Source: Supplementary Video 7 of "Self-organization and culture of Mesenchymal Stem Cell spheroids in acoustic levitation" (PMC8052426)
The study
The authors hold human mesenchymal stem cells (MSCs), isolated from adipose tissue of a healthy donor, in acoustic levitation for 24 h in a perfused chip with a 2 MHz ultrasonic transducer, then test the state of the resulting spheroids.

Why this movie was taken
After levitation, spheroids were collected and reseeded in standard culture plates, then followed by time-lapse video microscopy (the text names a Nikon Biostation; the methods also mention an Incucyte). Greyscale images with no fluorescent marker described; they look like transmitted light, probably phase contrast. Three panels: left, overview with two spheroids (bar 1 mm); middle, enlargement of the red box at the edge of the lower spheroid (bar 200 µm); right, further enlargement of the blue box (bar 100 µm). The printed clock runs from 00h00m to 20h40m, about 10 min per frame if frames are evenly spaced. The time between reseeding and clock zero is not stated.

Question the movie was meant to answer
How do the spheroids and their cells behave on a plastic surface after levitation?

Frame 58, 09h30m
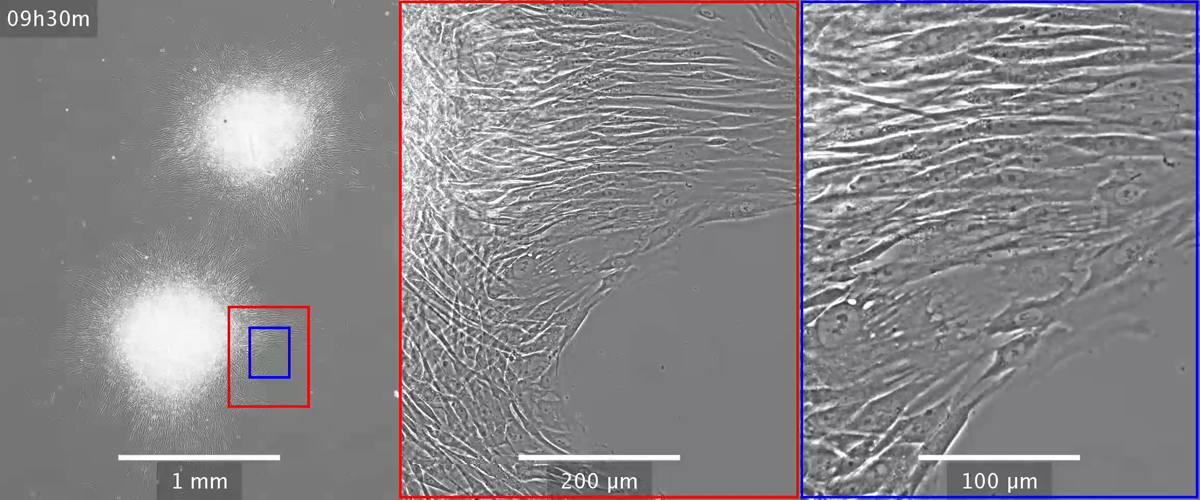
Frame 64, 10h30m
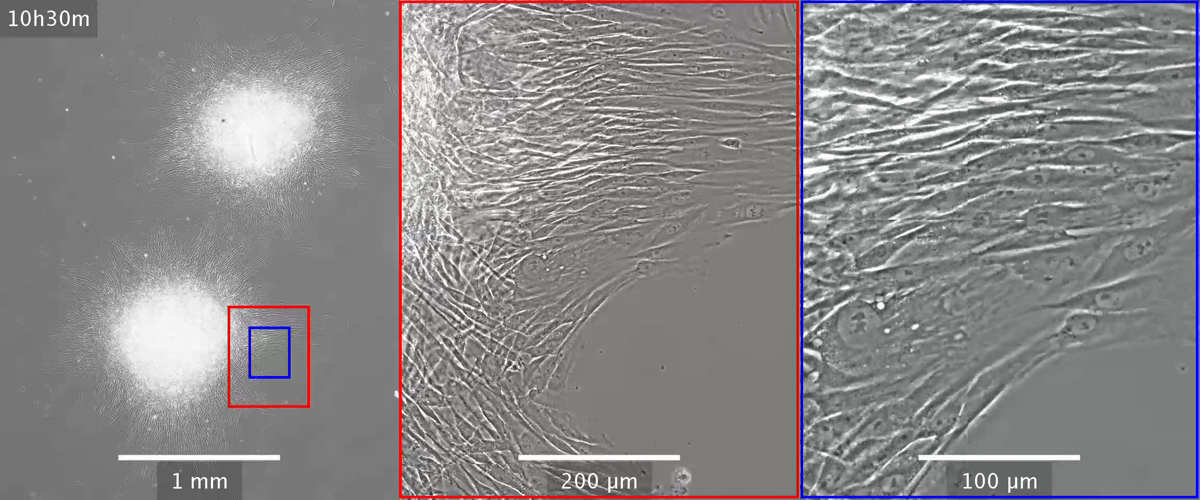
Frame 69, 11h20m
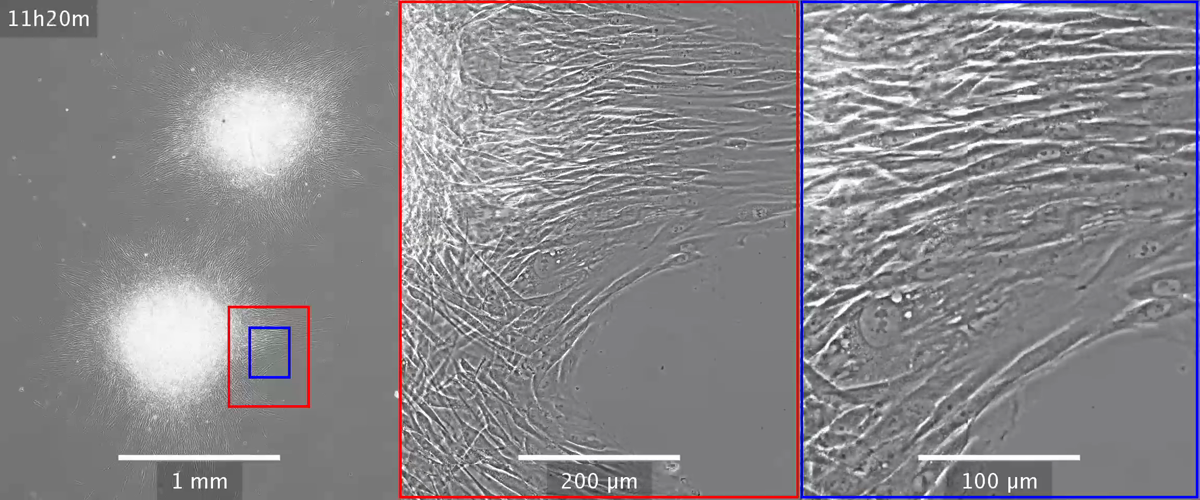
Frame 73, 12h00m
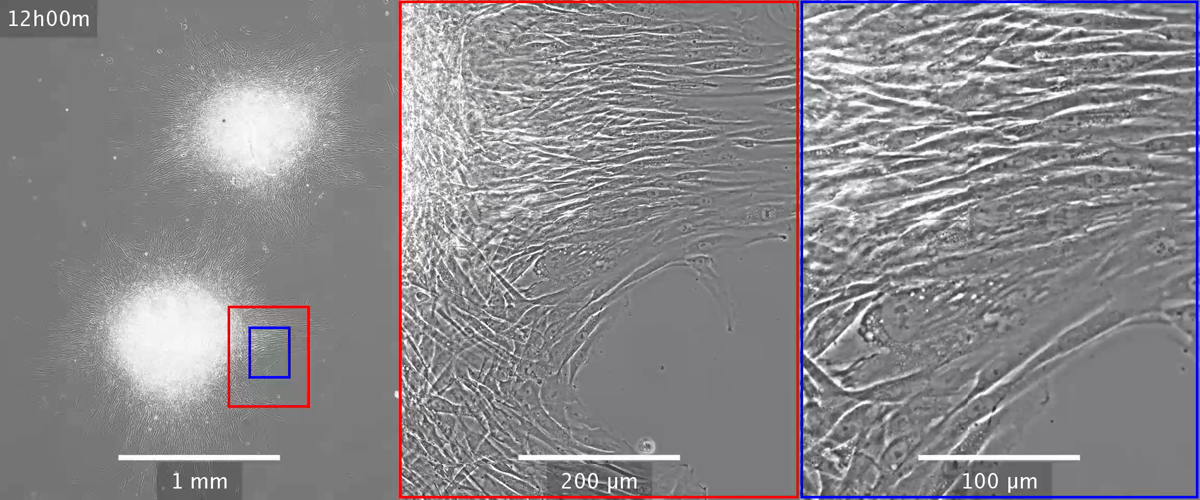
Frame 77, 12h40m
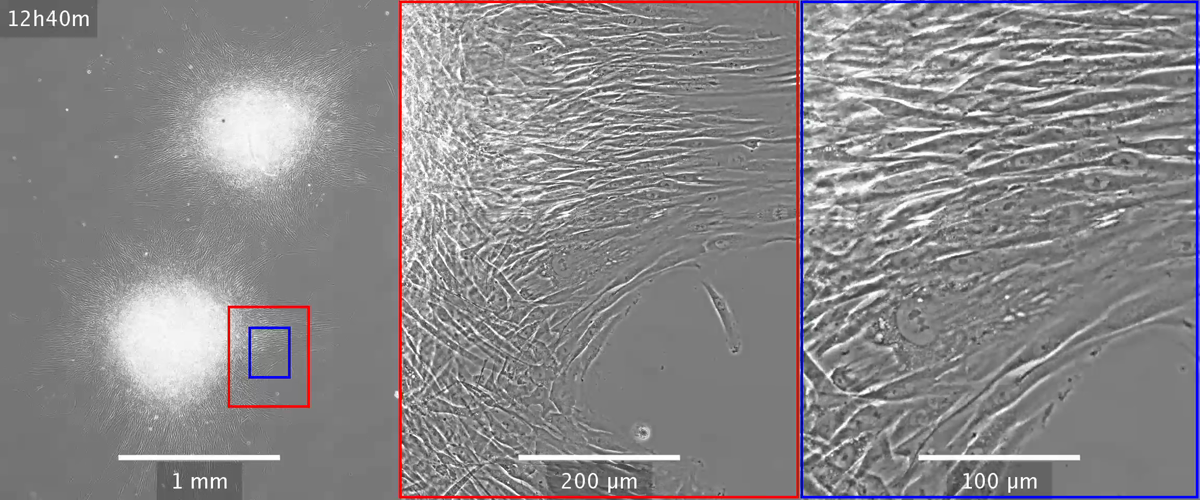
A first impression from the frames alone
A large-nucleus flat MSC switches from slow creeping to sustained fast migration through its spindle-shaped neighbours. Seen: the nucleus (about 28 µm by the notes) creeps at about 9 µm/h until 13h20m, then moves at roughly 35 µm/h from 15h20m to the end, with granules behind it. Its rear draws in at about 16h50m-17h10m. Known: large, flat, granular MSCs are usually considered slow or senescent-like, so sustained movement at or above the sheet's pace is not the simple expectation. Inference: release of a large rear adhesion, freed space ahead, or passive carriage by the sheet could each cause the change.

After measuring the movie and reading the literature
One large flat stem cell gradually speeds up
One of two unusually large stem cells in the field crept at about 6 µm per hour, then sped up in stages over several hours to a brief peak near 45-50 µm per hour as its tail let go, while most features around it kept a steady 7-10 µm per hour.

As human mesenchymal stem cells spread out of a reseeded spheroid, most form a sheet of aligned spindles. Beside a bay in that sheet sits one very large, flat, granular cell with a nucleus 27-30 µm wide. The first reader saw it switch from creeping to fast travel. The cell and its speeding-up are real; the single switch is not.

What cannot be settled comes first: adhesion, the leading edge, DNA content and senescence were not imaged, there is no non-levitated movie, and this is one cell.

The nucleus can be followed from about 2h10 to the end, so no second cell is spliced in. The stage is steady, and Supplementary Video 4 shows the same field and the same moving body in green. Speed was about 6 µm/h until 9h30. A segmented fit to later positions then prefers several stages over one: about 13, 23 and 44 µm/h with breaks near noon and 15h30. It fell to about 29 by the end.

Was it merely carried? Mostly not. Green features elsewhere kept a median of 7-10 µm/h with no rise. Early on, 26 of 63 were as fast as the large cell; in the two peak hours, 0 of 82 and 0 of 87 were. The same tracker did register the large cell's own rise. Still, nearby features showed a somewhat higher median in the last window, and a tug by a few attached cells remains possible.

Neither the speed nor the size is a rule. Three ordinary edge cells travelled at 41-46 µm/h for over an hour, and a second large-nucleus cell stayed at 4-5 µm/h. So 1 of 2 large cells did this.

Did letting go of the rear start the run? The order says no. Speed had already risen twice when the rear loop gave way between 16h10 and 16h20 and tail tip and nucleus jumped forward together. Release may explain the peak, not the onset; this is inferred from shape.

The simplest account is ordinary mesenchymal migration. Abrupt tail retraction in fibroblasts and spontaneous changes between motion states are in print. Adipose-derived stem cells that migrate well are on average smaller and less senescent, and marrow stromal colonies are mixed; one exception does not contradict an average.

The source paper says only that cells re-adhere, proliferate and spread; its three figures and supplementary PDF track no cells. What remains is one well-documented instance of known behaviour. Tracking many large nuclei with DNA-content and senescence stains would be the next step.

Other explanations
1) Passive carriage by the sheet (about 0.08). For: some edge cells move along the same wall at 19-46 µm/h; near median 15.2 in frames 99-105. Against: field median flat at 7-10; 0/169 features match it in the peak windows. Pull from a few attached cells is not excluded.
2) Rear release as the trigger of the fast phase (about 0.08 for onset; about 0.7 as contributor to the 16h-17h peak). For: tip and nucleus jump together at frames 98-99. Against: two speed increases, at about 12h and 15h30, come before it.
3) Freed space or alignment along the arc of edge cells (about 0.4, compatible with the best account). For: the path bends along the wall as speed rises. Against: the free edge lies below the path, not ahead. Not tested.
4) Two cells joined in error (below 0.02): nucleus visible throughout.
5) Drift, splice or seam (below 0.02): checks.
6) Senescent or polyploid cell: cannot tell without markers; not used as a claim.

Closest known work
Nearest for the motion: PMC11062138 (opened, passages), review of mesenchymal migration on lanes: spontaneous transitions between stationary and moving states, stick-slip dynamics. Same kind of change; differs in cell types and geometry. PMC10881163 (opened, passages) states that fibroblasts migrate discontinuously with abrupt tail retraction and that mesenchymal tail retraction appears to follow adhesion release: same as the 16h10 event.
Nearest for the cell: PMC11538215 (opened, passages), adipose-derived hMSCs in microchannels: migratory cells are faster, smaller and less senescent. Same cell type; an average in confinement, which one fast large cell does not contradict.
PMC6447157 (opened, passages), marrow stromal colonies by time-lapse: large cells tend to be non-dividing; cells vary widely. No acceleration event in the passages read.
PMC10531202 (abstract opening only): tetraploid cancer cells more motile; a lead only.
What is left as new: a single documented instance in an MSC sheet leaving a spheroid.

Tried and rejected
Unseeded nucleus tracking slipped onto granules after frame 72. First grid flow returned nothing. Phase-contrast patch flow of the sheet is pulled towards zero by parallel cells and fixed stripes, so it is used only on the nucleus, where one window dips to 9 µm/h (n=5). The 'big' columns of checks use a panel mapping about 10 px off at frame 57; replaced by same-panel values in a check. First segmented fit failed on syntax; rerun in a check. Near-neighbour counts are small (6-16 per window). The second large cell is partly under the striped row; its position was read mainly from the green channel.

